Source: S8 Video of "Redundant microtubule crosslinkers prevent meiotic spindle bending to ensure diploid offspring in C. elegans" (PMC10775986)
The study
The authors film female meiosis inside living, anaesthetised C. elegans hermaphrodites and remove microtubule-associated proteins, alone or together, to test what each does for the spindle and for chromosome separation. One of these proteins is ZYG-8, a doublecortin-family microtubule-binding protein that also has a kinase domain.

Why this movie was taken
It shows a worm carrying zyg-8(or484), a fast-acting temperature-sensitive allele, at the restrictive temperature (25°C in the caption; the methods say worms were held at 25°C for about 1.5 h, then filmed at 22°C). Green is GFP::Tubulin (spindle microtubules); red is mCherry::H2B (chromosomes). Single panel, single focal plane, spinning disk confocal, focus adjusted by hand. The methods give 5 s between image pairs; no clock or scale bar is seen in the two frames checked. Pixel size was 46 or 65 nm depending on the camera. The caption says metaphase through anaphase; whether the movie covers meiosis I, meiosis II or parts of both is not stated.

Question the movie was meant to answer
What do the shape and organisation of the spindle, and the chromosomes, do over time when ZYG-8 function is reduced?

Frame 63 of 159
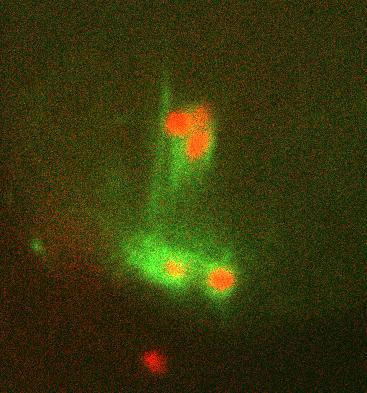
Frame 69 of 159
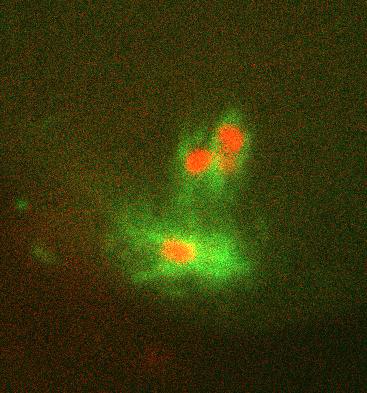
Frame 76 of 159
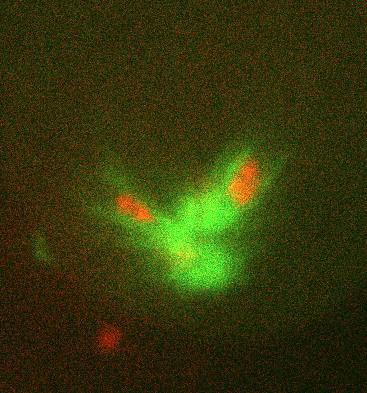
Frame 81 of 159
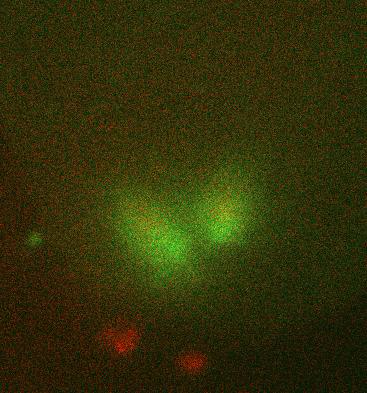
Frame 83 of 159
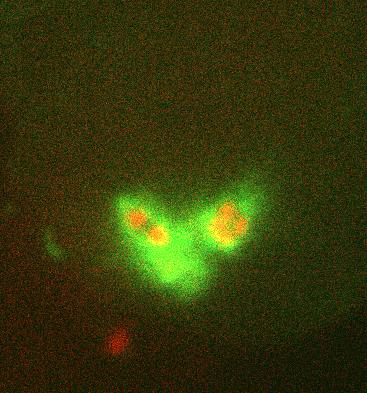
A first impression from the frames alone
Global compaction appears to rescue a branched array by gathering scattered chromosomes into one mass before segregation. Seen in frames: the projected distance between chromosome groups falls by nearly half between frames 55 and 69, the arms close between 83 and 87, and two facing groups appear by 105-109. Known: C. elegans oocyte spindles shorten before chromosomes separate. Inference: this ordinary shortening could act as a salvage step, drawing chromosomes off separate arms so that two sets can form without a clear metaphase plate. That would explain how segregation tolerates poor pole organisation.

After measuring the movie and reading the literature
Broken egg spindle shrinks, then separates chromosomes
In one filmed worm egg with a weakened spindle protein, a broken, branched spindle pulled together into one compact body and its chromosomes then moved apart as two groups; chromosomes began to come together before the spindle as a whole shrank, and whether shrinking rescues the division was not tested.

The test that would decide the claim, blocking or delaying shortening, cannot be run on these files, and neither can 3D pole tracking. Whether compaction rescues segregation is therefore untested. What follows rests on one oocyte.

The events themselves are there. By frame 54 the meiosis II array has a long upper arm with three chromosomes, a side arm seen at 49-52, and a lower body with one chromosome. Upper and lower chromosomes come 38-46% closer by frame 69. The V-shaped array closes between about 80 and 88, solidity rising from 0.82 to 0.94. Two facing groups are present by 105-109 and later move apart.

The order is less simple than proposed. By frame 69 about 60% of the eventual fall in chromosome separation has happened, but only about 15-18% of the fall in array area and radius, and about 30% of the fall in longest diameter. So the whole array is not what draws chromosomes together first. Local shortening may be: along the measured axis the arm end recedes by 69 of the 88 px approach. Microtubules also reach further beyond the upper chromosomes, 34 to 53 px by frame 69, which suggests a smaller inward movement. That signal is uneven, dropping at 76. Calling it congression is inference. Global compaction follows, area falling from 18.2k to 7.8k px, and the branches merge then.

The other movies do not settle cause. None of five shows chromosomes scattered on arms and then gathered. S7, one of five, shows a V-bent spindle that straightens, shrinks and segregates, but its measured chromosome spread does not fall as it shrinks. Four start unbroken. S10 is compact yet ends three-lobed, in another genotype.

The source paper already reports the outcome, citing this video: broken spindles form a bipolar anaphase B spindle and complete separation, and Fig 6 scores and shows them. The nearest paper opened, on klp-15/16, describes disorganised arrays that shrink, re-form and segregate two masses. In zyg-9 and tac-1 mutants abnormal spindles also shorten, yet only about half give two sets, which speaks against a dependable rescue.

What is left as new is the order of events in one oocyte, seen in one hand-focused plane, with saturated tubulin, no pole marker, an untracked side-arm chromosome and only about four resolved blobs. Tilt could explain part of it. A repeat in 3D with pole markers would show whether gathering and compaction are separate.

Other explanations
1. Shortening is the salvage step (first reader), about 22%. For: branches merge as the array shrinks, 80-92, and red Rg falls 50 to 28 px from 76-79 to 92-95; local arm shortening accounts for most of the early approach. Against: about 60% of the fall in separation precedes most global shrinkage; S7 red Rg does not fall as that array shrinks (41 at 105-111, 37 at 157-163), though focus affects it; S10 was compact yet ended three-lobed (other genotype). No comparison without shortening.
2. One bent or splayed bipolar spindle, seen obliquely, that unbends, about 15%. For: S7; published zyg-8 spindles are bent; a reviewer saw a possible monopole or clustered multipole. Against: two to three arms carry separate chromosomes at 49-56 and 73-79.
3. Focus or rotation alone, about 3%. For: hand focus, tilt in a single plane could shorten a projected distance. Against: continuous trends over 54-60, 66-69 and 82-105, two thresholds agreeing.

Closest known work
Nearest: PMC5614648 (opened at passages): klp-15/16(RNAi) disorganised arrays shrink before anaphase, re-form bundles and segregate two masses with errors. Same: failed metaphase array, shrinkage, two-way segregation. Differs: collapsed ball rather than arms; SPD-1 bundling and KLP-18 sorting credited.
PMC9851561 (opened at passages): non-bipolar zyg-9/tac-1 spindles shorten clearly, yet only about half of oocytes separate two sets, some one or three; counts against dependable rescue.
PMC11398696 (opened at passages): zyg-8(or484) and degron spindles long, bent, multipolar; cites the source paper for segregation; klp-18 monopoles losing ZYG-8 segregated both ways in 4/12.
PMC8963883 (opened at passages): bipolar reorganisation after monopole disruption.
PMC10329006 (abstract only): bi-orientation not strictly required.
Left as new: only the order of events in one oocyte, chromosome approach ahead of whole-array shrinkage.

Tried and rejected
Red radius of gyration before frame 54 and near 112: set by which chromosomes are in focus. Integrated tubulin: saturation and focus. Micrometres: pixel size is 46 or 65 nm. Twelve chromatids or equal sets: not resolved, lower set blurred. Arm-axis values after 75: anchors switch to different chromosomes and the side arm enters. 'Chromosomes slide steadily along the arm': dropped, since the outside signal falls at 76 and most of the approach is matched by arm shortening.

